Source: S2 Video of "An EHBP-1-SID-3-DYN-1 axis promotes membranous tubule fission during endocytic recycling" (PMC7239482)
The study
The authors ask whether the tyrosine kinase SID-3 (the worm ACK homolog) has a part in returning internalised cargo to the cell surface in intestinal epithelial cells, using live worms, mutants and tagged proteins.

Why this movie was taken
It is the mutant half of a pair; S1 Video shows the wild-type background. The worm carries sid-3(ok973), an early stop that removes the C-terminal 690 amino acids of SID-3. Green is hTAC-GFP, a recycling cargo (human IL-2 receptor alpha chain) that labels endosomes, which form a largely tubular network in these cells. Red is DYN-1-mCherry, the worm dynamin, a GTPase of a family known to cut membranes. Single merged panel, live spinning disc confocal, one frame per 0.7 s for about 12.6 s by the caption (the file has 20 frames). The caption says young adult; the methods say L3 larvae for this kind of imaging. No scale bar or clock is visible in the frames seen.

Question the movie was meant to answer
How do the hTAC-GFP-labelled endosomes behave over time in this mutant, and where is DYN-1 relative to them?

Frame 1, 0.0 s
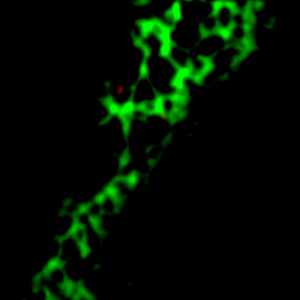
Intestinal epithelial cells of the worm continually internalise membrane proteins and send many of them back to the surface. hTAC, a cargo taken up without clathrin in other work, returns through recycling endosomes that form tubules and sheets in these cells. Carriers must be cut from that network to reach the plasma membrane, and dynamins can do this by assembling around a membrane neck and constricting it as they hydrolyse GTP. This worm makes SID-3 without its C-terminal 690 residues, so the movie asks whether the endosomes still divide and whether DYN-1 still reaches them.

At the start, the hTAC-GFP endosomes are extensively joined: broad, cargo-rich swellings connect through fine bridges, and membrane loops around unlabelled spaces, probably gut granules, lipid droplets or other organelles. Few separate hTAC-positive structures lie beyond the network, though some could connect outside this optical plane. Visible DYN-1-mCherry is limited to two puncta. One sits in a cargo-free gap beside a branched node; the other overlaps the network's edge, near a small loop. The thin bridges carry no detectable DYN-1. That would fit poor dynamin recruitment, but one frame cannot show whether scission is failing, and dim DYN-1 may fall below the display threshold.

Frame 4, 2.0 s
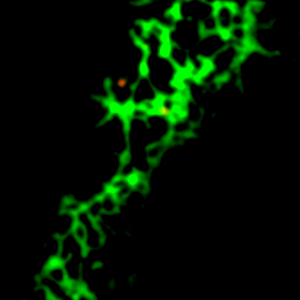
The recycling network stays joined over these two seconds, and no carrier visibly leaves it. The main nodes and loops keep their arrangement. The neck below the branched node was only a faint thread at the start; it fills into a continuous bridge within the first 0.7 s and stays continuous, so it is far from pinching through here. hTAC membrane may have flowed into it, or it may have come into focus. One very fine strand across a large opening fades with no DYN-1 on it; it may have broken or left the plane.

More hTAC-positive tubules and loops appear along one flank, some attached to the network. Because they emerge at several sites while the whole network brightens, a small focus or body shift probably explains much of this, although endosomal tubules can also extend this fast. The cargo network is therefore wider than the first plane showed.

Both DYN-1 puncta brighten, and both shift the same way by similar amounts, mostly in the first 0.7 s, while the hTAC nodes hold still. The shift lays one fully over hTAC membrane beside the small loop, so this overlap need not mean recruitment, and nothing divides there. The other stays in its gap and gains some GFP-channel signal at its own position, perhaps from a small cargo vesicle or an autofluorescent gut granule. Beyond these two, DYN-1-channel signal is only a faint speck in a bright swelling.

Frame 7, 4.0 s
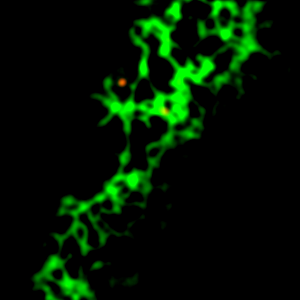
The bridge below the branched node is now thinning: its middle narrows and dims stepwise over these two seconds, while the swellings at either end stay in place. hTAC membrane is probably draining from the neck or being stretched, though a slight tilt out of focus could add to the dimming. A faint thread still joins the two sides, so this is constriction without scission so far, and no DYN-1 is detectable on it. A fine arch between two cargo-rich swellings higher in the network also fades, again without DYN-1, and may have broken or left the plane.

Along the flank, thin tubules and partial loops keep appearing, including one below the lower node. The main network holds its position sideways, but that does not exclude a small change in depth, so real tubule extension and refocusing both remain possible.

Both DYN-1 puncta stay put, and the one on hTAC membrane still divides nothing. The GFP-channel signal in the other dips once but ends about half as strong again as at 2.0 s, while its DYN-1 signal rises less. It may be coming into focus or gaining cargo; the channel alone cannot say which.

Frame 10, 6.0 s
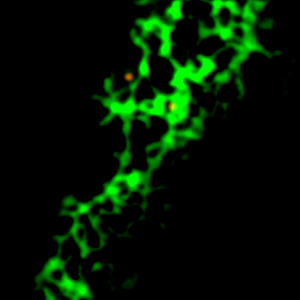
The neck below the branched node does not divide: it stays thin until 5.3 s, then thickens again into a continuous bridge by 6.0 s, still without detectable DYN-1. hTAC membrane may have flowed back into it from the swellings, or the tubule may have returned to focus. Either way, the earlier thinning was not committed scission.

The branched node itself puts out a new side tubule, just beneath the cargo-free DYN-1 punctum. It starts as a blunt bud at 4.6 s and by 6.0 s reaches across the gap to the link on the far side, enclosing a small space. This could be tubule extension and fusion, or a curved tubule entering the plane. The fine arch higher in the network reappears by 5.3 s before fading again, so its previous loss was probably a shift in depth. Along the flank, thin tubules link and unlink while the thick nodes hold still, and no clear carrier is released.

Both DYN-1 puncta jump between 5.3 and 6.0 s, in nearly the same direction and by about one punctum's width, while the hTAC network barely moves. The GFP-channel signal of the cargo-free punctum jumps with its DYN-1 signal, so a mismatch between channels does not explain this. A body movement that shifts both structures past the network is likelier than independent transport.

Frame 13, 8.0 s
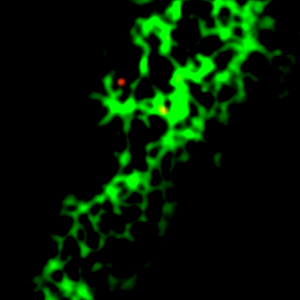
The recycling network remains joined, and its thin links are again where it changes. The neck below the branched node narrows again, abruptly between 7.3 and 8.0 s, down to a faint thread, while the swelling beneath it brightens and rounds up; membrane probably moves back and forth between neck and swellings, though tilt could contribute. The link from this node to the tubule above dims after 6.6 s but stays continuous. The new side tubule loses its far contact between 6.6 and 7.3 s and is left as a short hook on the node. The cargo-free DYN-1 punctum lies close by but not on the parting point, so retraction, a cut or a change in depth all remain possible.

Tubules and loops along the flank strengthen together. One outlying hTAC structure brightens in place rather than travelling from the network, so it is probably entering focus, not a released carrier. A rounded hTAC bud also stands out by 6.6 s on the rim of the opening beside the large central swelling, and stays attached.

The two DYN-1 puncta drift back together to where they were before the jump at 6.0 s, with the GFP-channel signal of the cargo-free one still riding on it. This reversible, shared excursion fits passive body movement better than directed transport, so one punctum's overlap with the small loop's rim does not establish recruitment there. Fainter DYN-1-channel specks now show in bright hTAC swellings; they may be weak DYN-1 or GFP bleed-through.

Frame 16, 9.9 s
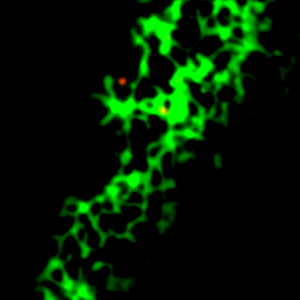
The mutant's recycling network is gaining links, or bringing more of them into view, rather than dividing. The link between the branched node and the tubule above it thins at 8.6 s and is strong again by 9.9 s without parting. Across the large opening higher in the network, fine hTAC strands appear first as separate stretches, then meet in a three-way junction by 9.9 s. Lower down, two tubule ends close into a loop. Fusion of extending tubules could build both connections, but a small depth change could also reveal them. In the opposite direction, the hook on the branched node is gone by 9.9 s, absorbed into the node or out of the plane, with no free body left behind.

The neck below the branched node stays a faint thread, with no visible DYN-1 and no movement of the swelling below it. Thin necks thus persist for seconds without a clear release.

Both DYN-1 puncta again make small, matched movements. A faint DYN-1-channel speck persists in one bright hTAC swelling higher in the network, too weak to separate from bleed-through. The small loop beside one of the distinct puncta remains intact, so no division is visible where DYN-1 overlies hTAC membrane.

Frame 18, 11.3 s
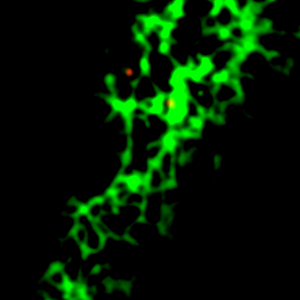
The recycling network shows its first plausible carrier: the small hTAC bud beside the large central swelling, attached to neighbouring membrane at 9.9 s, hangs by a dim neck at 10.6 s and is isolated inside its opening at 11.3 s. It carries no visible DYN-1. A thin neck may have given way, but the separation coincides with a wider shift of the scene, and a tether below detection or outside the plane could still hold the body. Division in this mutant may be rare rather than absent, but this is not proof of it.

Most other changes come together after 10.6 s. The neck below the branched node is a continuous bridge again, already recovering at 10.6 s, and a long straight tubule appears at the flank below the central swelling. Meanwhile the strands of the three-way junction largely vanish, and the lowest group of endosomes shifts slightly away and loses its visible link to the rest. Such widespread gains and losses fit a shift in depth or body position better than simultaneous fusion and scission.

Both DYN-1 puncta jump in parallel at the same moment, carrying one across the small loop onto the central swelling. The other keeps its GFP-channel signal at the new position. This further supports a shared physical displacement, not recruitment to a scission site.

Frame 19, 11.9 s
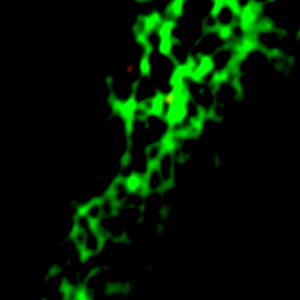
The recycling network stays joined, and the possible carrier from the last note has not travelled. The small hTAC body remains isolated inside its opening, dimmer and barely displaced, with no visible DYN-1. It may be a newly freed vesicle or a bud whose tether lies outside this plane; its separation has lasted two frames, and nothing shows it heading for the plasma membrane.

Below the large central swelling, the curved hTAC tubule that had a free end at 11.3 s meets the neighbouring tubule again. It restores a small ring that had stood closed for most of the movie, so its opening was probably a brief loss of view rather than a break followed by fusion. The neck below the branched node thins once more, and its lower attachment fades to a faint link, continuing the reversible narrowing seen earlier.

The network is also being stretched: its lower endosomes slide farther from the central nodes while the upper ones move slightly the other way, which points to movement of the gut or body. Fine hTAC tubules and outlying structures dim widely, and the cargo-free DYN-1 punctum dims too, so loss of focus is likelier than DYN-1 disassembly. Both puncta again shift together, and no DYN-1 appears at the thin necks.

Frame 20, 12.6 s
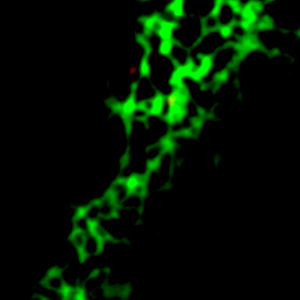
The mutant's recycling network ends the movie still largely joined, and its one candidate carrier is no longer separate. The opening is empty, but a rounded hTAC bud of similar size and brightness now sits on its rim, close to where the body stood before it separated. It has probably rejoined its parent membrane, or it never left and its tether has come back into focus. A different bud is possible, but either way no release is shown.

The ring below the central swelling reopens into a curved tubule with a free end, repeating its earlier opening. The three-way junction is complete again while several loops along the flank disappear, so shifting depth probably explains much of this apparent linking and unlinking. The lowest endosomes have slid still farther from the rest and show no link to them; this parting comes with stretching of the whole network, not a local cut. The neck below the branched node is still a faint thread, with no completed cut.

The same two DYN-1 puncta shift together once more, one over the central swelling, and none appears on the thin necks. Sparse DYN-1 and persistent bridges would fit impaired scission, but this movie alone cannot show whether SID-3 loss causes either.

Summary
Intestinal cells return internalised cargo such as hTAC by cutting carriers from recycling endosomes. Dynamins can do this by constricting membrane necks. In this sid-3 mutant, the hTAC endosomes remained an extensively joined network of swellings, bridges and loops through 12.6 s, though the lowest group lost its visible link from 11.3 s.

Change was concentrated in thin tubules. The neck below the branched node was a faint thread at 0.0 s, filled by 0.7 s, thinned by 4.0 s, recovered by 6.0 s, thinned again by 8.0 s, thickened by 11.3 s and ended as a thread, never clearly cut. A side tubule from this node crossed a gap at 6.0–6.6 s and was gone by 9.9 s. One small hTAC body stood apart only at 11.3–11.9 s; at 12.6 s a similar bud sat on the neighbouring membrane, so it probably never left.

Many links came and went together. From 11.3 s the network also stretched, its lower endosomes sliding away from its centre, so depth and body movement explain much of the apparent linking and unlinking. Two DYN-1 puncta persisted and shifted together.

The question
Partly. The hTAC endosomes stay connected, with flexible thin links and no proven release. DYN-1 forms two distinct puncta: one in a cargo-free gap, the other beside or over cargo membrane (0.0, 4.0, 8.0, 11.3 and 12.6 s). Fainter DYN-1-channel specks in a few bright swellings, clearest at 8.0–10.6 s, may be weak DYN-1 or bleed-through. None marks the thinning neck.

The wild-type movie, S1, looks different: about 30 DYN-1 spots in its first frame against two here at the same display level, many on hTAC membrane, and a network in more separate pieces, the largest about 40% of the labelled area against mostly 85% or more here. This fits DYN-1 recruitment and endosome division that depend on SID-3, but it compares one animal of each, with different fields and possibly different display settings. Thin bridges also last through S1, so a lasting bridge alone does not show failed scission. Nor need every cut use DYN-1: the dynamin relative EHD1 cuts membrane tubes in vitro and can replace worm RME-1 (PMC6281616).

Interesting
1. The neck below the branched node repeatedly thins and recovers between persistent swellings. Membrane may flow back and forth, or constriction may begin and fail. I am moderately sure of the thinning, unsure of its cause. Fast volumetric imaging with photobleaching of one swelling would separate flow from tilt and test continuity.

2. The DYN-1 puncta jump together past the network at 6.0 s, return by 8.0 s and jump again at 11.3 s. GFP-channel signal moves with the cargo-free punctum, so this is not a channel offset. They may ride another layer or organelle. Gut autofluorescence is weak under mCherry excitation (PMC11708769), so it alone probably does not explain spots this bright in mCherry. Their carrier is unknown; a granule marker and untagged controls would test it.

3. hTAC membrane encircles rounded, unlabelled spaces, several lasting throughout. Neighbouring organelles may shape the network or contact it. I am sure of the loops, not their contents; lipid-droplet and granule markers, or correlative electron microscopy, would identify them.

